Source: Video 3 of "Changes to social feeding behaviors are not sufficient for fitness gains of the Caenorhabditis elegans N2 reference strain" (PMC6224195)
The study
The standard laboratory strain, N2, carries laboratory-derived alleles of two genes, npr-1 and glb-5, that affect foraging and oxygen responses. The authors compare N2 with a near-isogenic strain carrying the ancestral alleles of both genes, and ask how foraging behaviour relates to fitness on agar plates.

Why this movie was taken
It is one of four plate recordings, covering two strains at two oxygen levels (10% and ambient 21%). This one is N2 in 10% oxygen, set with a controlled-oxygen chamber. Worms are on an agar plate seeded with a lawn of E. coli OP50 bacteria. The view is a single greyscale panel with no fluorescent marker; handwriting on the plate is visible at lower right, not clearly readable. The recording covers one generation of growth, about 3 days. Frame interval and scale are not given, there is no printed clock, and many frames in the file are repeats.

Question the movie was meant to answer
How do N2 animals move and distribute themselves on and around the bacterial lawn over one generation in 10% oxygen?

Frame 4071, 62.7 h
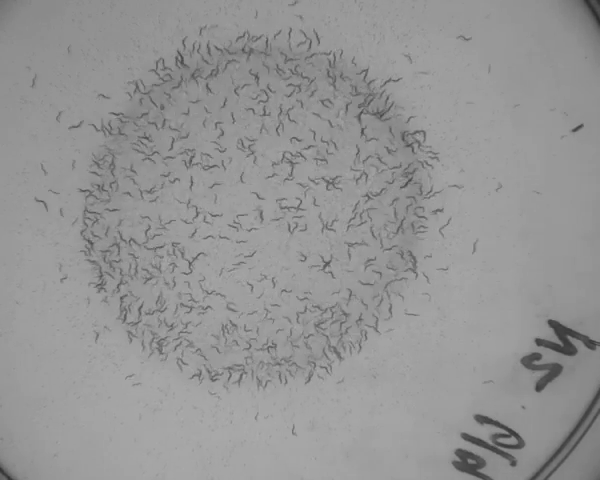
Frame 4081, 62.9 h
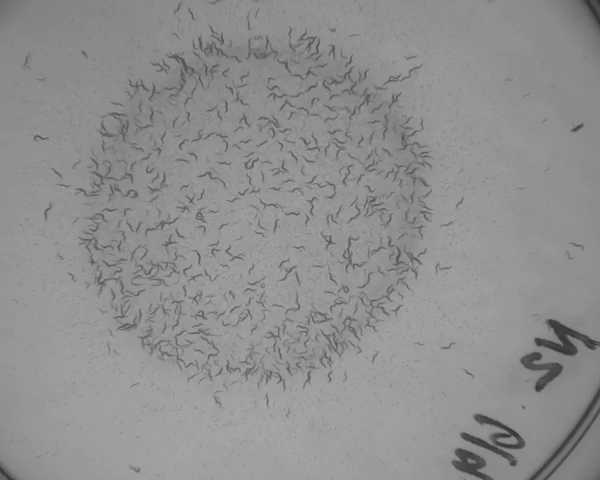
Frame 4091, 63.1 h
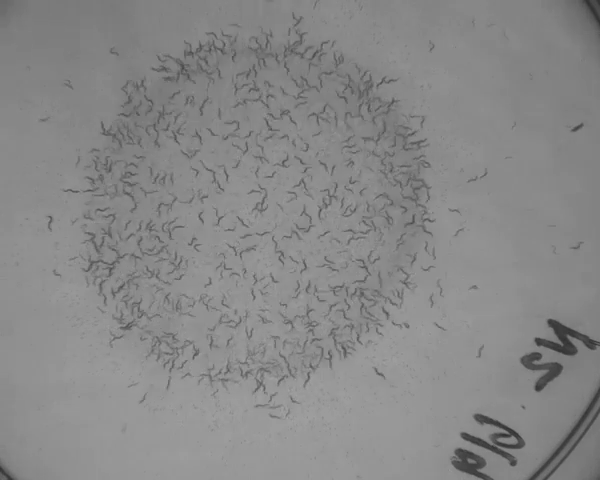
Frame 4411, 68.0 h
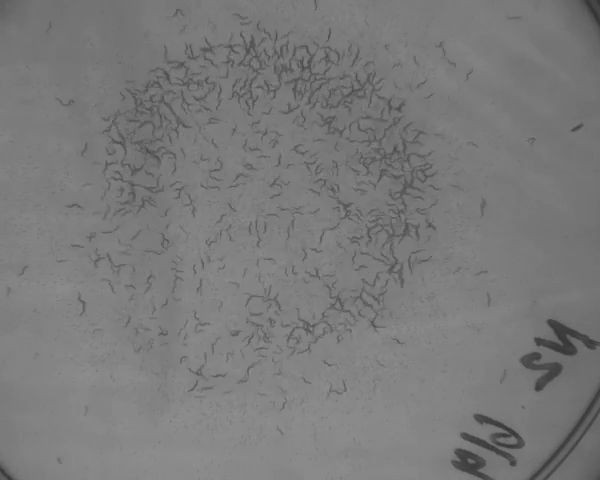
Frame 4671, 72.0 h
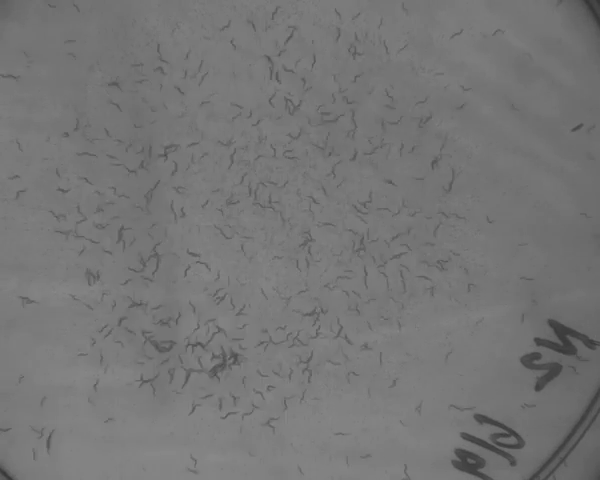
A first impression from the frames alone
The lower-left sector is vacated first but holds the densest crowd and a tangle at the end. Seen: the lower-left belt thins by 67.2-68.0 h while the upper and right arc packs. That pack spills inward and scatters (69.9-70.7 h), and by 72.0 h the densest group, with a dark tangle, lies at the lower left. If worms simply followed the last food, ground emptied first should not regain the greatest crowd. Inference: the crowd may move as a loose swarm, lower-left bacteria may have survived or regrown after worms left, or worms released from the last arc may have collected there by contact. Known: the notes cite other work in which even N2 can swarm when food is nearly gone.

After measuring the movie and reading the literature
Worms chase the last food, then scatter
On one plate the crowd of worms shrank toward the last visible bacteria at the upper right, scattered over the whole old lawn within about 40 minutes once these had gone, and then gathered loosely at the bottom and lower left, the part they had emptied first, for reasons that one movie cannot settle.

This is one event on one plate. No bacteria were measured directly, no worm could be followed, and none of the three other movies runs past food exhaustion, so the cause of the last step is untested.

As N2 worms finish their lawn, the lower-left belt empties first: its octant share halves, from 13-14% to about 7%, while the top and upper right rise to 19% each. Condensation does not explain this, because worm contrast is equal in the two sectors and normalised counts agree.

Looking only at pixels away from worms, the dark rim of the lawn fades first at the bottom, lower right and left, by about 67 h, and lasts longest at the upper right, until about 69-70 h. The background picture shows the same shrinking crescent. Worms therefore crowd where visible lawn remains. The match is not perfect: they stay 0.5-1.5 h after the right-hand rim becomes faint, and the lower left itself cannot be read through the condensation streak. Video 4, N2 in ambient oxygen, also empties one side (1 of 3 movies), but there the vacated rim still looks darker than most of the rest. Food following is thus supported only for this plate.

When the crescent is gone the crowd breaks up. Directional bias falls from 0.24 to 0.04 lawn radii between 69.9 and 70.5 h, and the density map at 70.85 h no longer resembles that of 69.6 h (correlation 0.09). No dense pack crosses the centre. This favours dispersal and re-formation over a travelling swarm, but a loose wave between sampled frames remains possible.

In the last hour the bottom and lower left regain worms, 30-34% of the total against 25% expected, with small tangles that change place. Tile permutation supports the bias in 9 of 10 frames; a more cautious object test does so in only 1 of 12. The peak is lower than the earlier pack, and about a third of the worms lie outside the old edge. Rim darkness rises slightly there, but also elsewhere, so regrowth is neither shown nor excluded.

The source paper uses the videos for bordering; the figures opened do not show this sequence. The nearest work reports food-driven clusters that disperse at depletion, and cites N2 swarming near exhaustion. What is left is a weak re-gathering, seen once. Replicates filmed past exhaustion with fluorescent bacteria and faster frames would decide.

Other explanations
1. Travelling swarm, about 15%. For: the NE peak moves inward from r = 0.84 to 0.58 R between 69.7 and 70.5 h, and later bias is steadily to S/SW. Against: map correlation falls to 0.09, no central pack, and shares rise along both sides. A loose or fast wave between kept frames is not excluded.
2. Thin surviving or regrown bacteria at S/SW, about 25%. For: worms return and the bias lasts an hour; rim deficit rises slightly at S (0.8 to 1.5) and SW (2.0 to 2.9) from about 69.6-70.2 to 71.6 h. Against: NW and NE rise by 0.5-0.6 too, and the SW value does not change when the worms leave, as a streak would behave. Percentile background in streak-free S stays flat at 0.968-0.977 in windows starting 68.9 to 70.6 h. Unresolved.
3. Chance clumping, about 15%. For: object-rotation p mostly above 0.05. Against: tile test 9 of 10 frames, and bearing 233-301 deg in all 12 frames from 70.6 h.
4. Haze or contrast artefact, under 5%.
5. Light, temperature or tilt gradient: no test available.

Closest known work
Nearest: PMC6522220 (opened). npr-1 clusters move with local food depletion, tend not to return to visited ground, and disperse at complete depletion; it cites N2 swarming when a clonal population has eaten almost all food. Same: food-linked crowd, then dispersal. Left as new: loose re-gathering on first-emptied ground by N2, on one plate.
PMC7202895 (opened): thousands of N2 swarm across lawns along a bacterial gradient; loaded as a dense mass.
PMC13252393 preprint (opened): off-food network then food-directed wave, N2 included; no account of the time after exhaustion in passages read.
PMC6379388 (opened): dynamic networks from collision and alignment, dauers at far higher density.
PMC12757804 (opened): starved worms disperse, small colonies regrow from carried bacteria, and days later worms gather on secreted material.
PMC12665682 review (opened): nothing closer in passages read. PMC4445038 (search listing only): starved L1 aggregation.

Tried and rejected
Rim-to-outside darkness was spoiled in SW by the condensation streak. Percentile background could include worm shadow where worms are dense, so it was repeated on worm-free pixels only. The per-object z score for the SW quadrant (up to 2.5) was set aside because the quadrant was chosen after seeing the movie. The object-rotation test merges touching worms and is over-cautious, so a tile permutation was added; both are reported. Individual tracking is not feasible at 7.4 min spacing.

